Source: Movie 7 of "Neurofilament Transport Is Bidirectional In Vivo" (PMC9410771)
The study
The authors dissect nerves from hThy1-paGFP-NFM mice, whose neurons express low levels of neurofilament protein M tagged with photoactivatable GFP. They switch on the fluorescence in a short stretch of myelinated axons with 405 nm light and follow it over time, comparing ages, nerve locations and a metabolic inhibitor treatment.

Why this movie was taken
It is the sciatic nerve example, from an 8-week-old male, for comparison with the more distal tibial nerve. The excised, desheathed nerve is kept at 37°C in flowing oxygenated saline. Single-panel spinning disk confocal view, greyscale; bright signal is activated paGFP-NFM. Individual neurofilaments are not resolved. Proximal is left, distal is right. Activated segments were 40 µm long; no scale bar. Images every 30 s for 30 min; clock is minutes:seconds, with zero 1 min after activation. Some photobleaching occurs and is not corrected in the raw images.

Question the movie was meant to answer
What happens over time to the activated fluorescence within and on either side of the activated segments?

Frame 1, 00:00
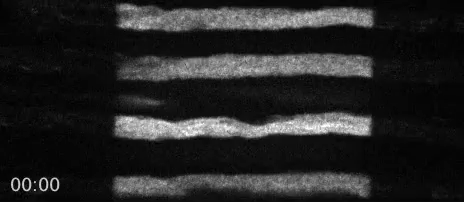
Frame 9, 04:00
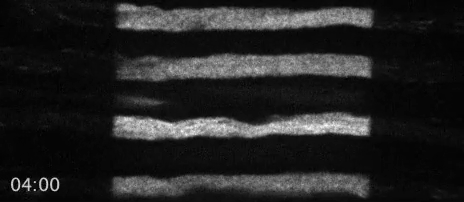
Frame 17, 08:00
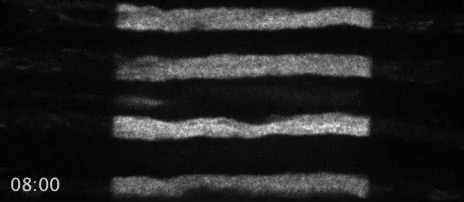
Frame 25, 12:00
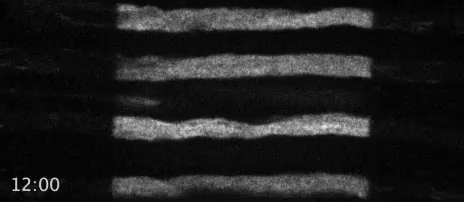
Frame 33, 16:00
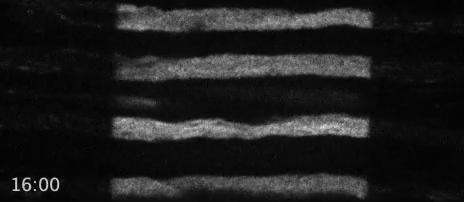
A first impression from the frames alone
Marked neurofilaments neither slide nor spread for half an hour. Frames: every segment keeps steep ends and nearly dark flanks at 00:00, 16:00 and 30:00. The notes report that the companion tibial recording from a male of the same age is already blurred by 4 minutes, and that even the recording filed as glycolytic inhibition spreads later. Inference: sciatic filaments here may be paused far longer, this nerve may have lost ATP during dissection, or this file may have been exchanged with the inhibited one. These have very different meanings, and the image alone cannot separate them.

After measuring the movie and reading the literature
The frozen "sciatic" movie is the inhibitor-treated nerve
Marked neurofilaments in this one recording really do stay put for half an hour, but its axons are the ones the paper prints as its energy-poisoned nerve (Figure 3C), so the file very probably carries the wrong caption and says nothing unusual about sciatic nerve.

What could not be tested comes first: there is no acquisition metadata, no ATP or viability readout, and figures could be compared only by eye and by landmark, not by registration. File 4 was not opened.

The question is whether neurofilaments in an 8-week sciatic nerve can sit still for half an hour when tibial ones spread. In this recording they are still. After dividing each profile by its own centre, 0 of 8 segment ends drop below 84% of their starting steepness at 29.5 min, against 38 of 46 ends in the five other movies opened. Just inside the ends, brightness falls relative to the centre at 1 of 8 ends here and 42 of 46 elsewhere. Raw flank brightness rises at 0 of 8 ends here, and at 10 of 10 and 8 of 8 in files 3 and 6. Against this, the bleach-normalised flank of file 7 drifts up late and overlaps file 5 proximally, and one oblique end gains 2.4% by 4 min. Trace movement is therefore not excluded; large movement is.

The meaning changes once the figures are opened. Figure 3C, labelled glycolytic inhibitors, prints three axons, and all three are in this file: the dim left corner, the short out-of-focus streak, the waist and the spacings agree. At 30 min the transient flank puncta coincide too. Figure 7B, labelled sciatic, shows different axons that spread, and they are in file 6. File 3, captioned as inhibited, spreads and shows the untreated male of Figure 3B. Files 1, 2 and 5 match the 2-week, 4-week and 8-week female panels. Thus 6 of 6 opened files disagree with their supplied captions.

The simplest account is that files and captions are shuffled and this file is the inhibitor control. The paper says inhibitors left ends sharp for 30 min and cut fluxes by 98% and 71%. PMC10035772, from the same mouse line, reports the same block. The first reader's exchanged-file alternative is right; long pausing in sciatic nerve is contradicted by Figure 7, where anterograde flux exceeds tibial.

Seen: no detectable spread in four axons of one field, and identity with Figure 3C. Inferred: that the figure label is the correct one (about 95%) and that energy loss is the cause here. The quantified results are plotted from figures and not affected by what was found. Anyone reusing the movies should match them to the figures first. Nothing here is new biology.

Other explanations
1. Real long pausing in untreated sciatic axons. Against: Fig 7B and file 6 (8 of 8 ends blur) and Fig 7C (95 sciatic axons, distal flux higher than tibial), and the axons are those of Fig 3C. About 1%.
2. Untreated sciatic nerve that lost ATP in dissection, with Fig 3C mislabelled. It would look the same and pixels cannot exclude it, but it needs this file's caption to be right while the 5 other opened files also disagree with theirs. About 2%.
3. Another arrested preparation (damaged or dead), with no bearing on the label. Not tested; no viability readout. About 2%.
4. Bleaching or display artefact hiding spread. Against: three measures (edge steepness, inner depletion, raw flank) find none or almost none in file 7 and find spread elsewhere. For: the normalised late flank rise in file 7 overlaps file 5. Under 1% for substantial hidden spread; trace flux remains possible.
5. Simple two-way swap of Movies 3 and 7. Rejected: file 3 shows the Fig 3B axons and file 6 the sciatic ones.

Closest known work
PMC9410771 (source, opened): same axons and same lack of spread, attributed to glycolytic inhibition; only the caption attached to the file differs.
PMC10035772 (opened; nearest independent paper): same mouse line, adult tibial nerve, 5 µm pulse-escape. 2-deoxyglucose plus iodoacetate blocked loss of fluorescence over 30 min (its Fig 7, Movie 2), while >80% left within 3 h untreated. Same biology; differs in activated length, age and readout.
PMC5078996 (not opened; listing only): glycolysis and vesicle transport, a different cargo.
What is left as new: nothing biological, only the file-to-caption mismatch. Two searches found no correction notice, which is weak evidence of absence.

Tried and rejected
A first error-function fit printed mislabelled columns and crashed on file 1; only its file 7 saturation and duplicate-frame lines are used. Normalised flank brightness at late times was dropped as a discriminator because file 7 overlaps file 5 proximally. Raw flank gain fails in files 1 and 2, where spread is visible but bleaching dominates (2/10 and 6/10 ends rise). Automatic band detection skipped some axons in files 2 and 5, so the counts cover detected axons only. Registration to figures was not possible. Correction-notice searches were unproductive.

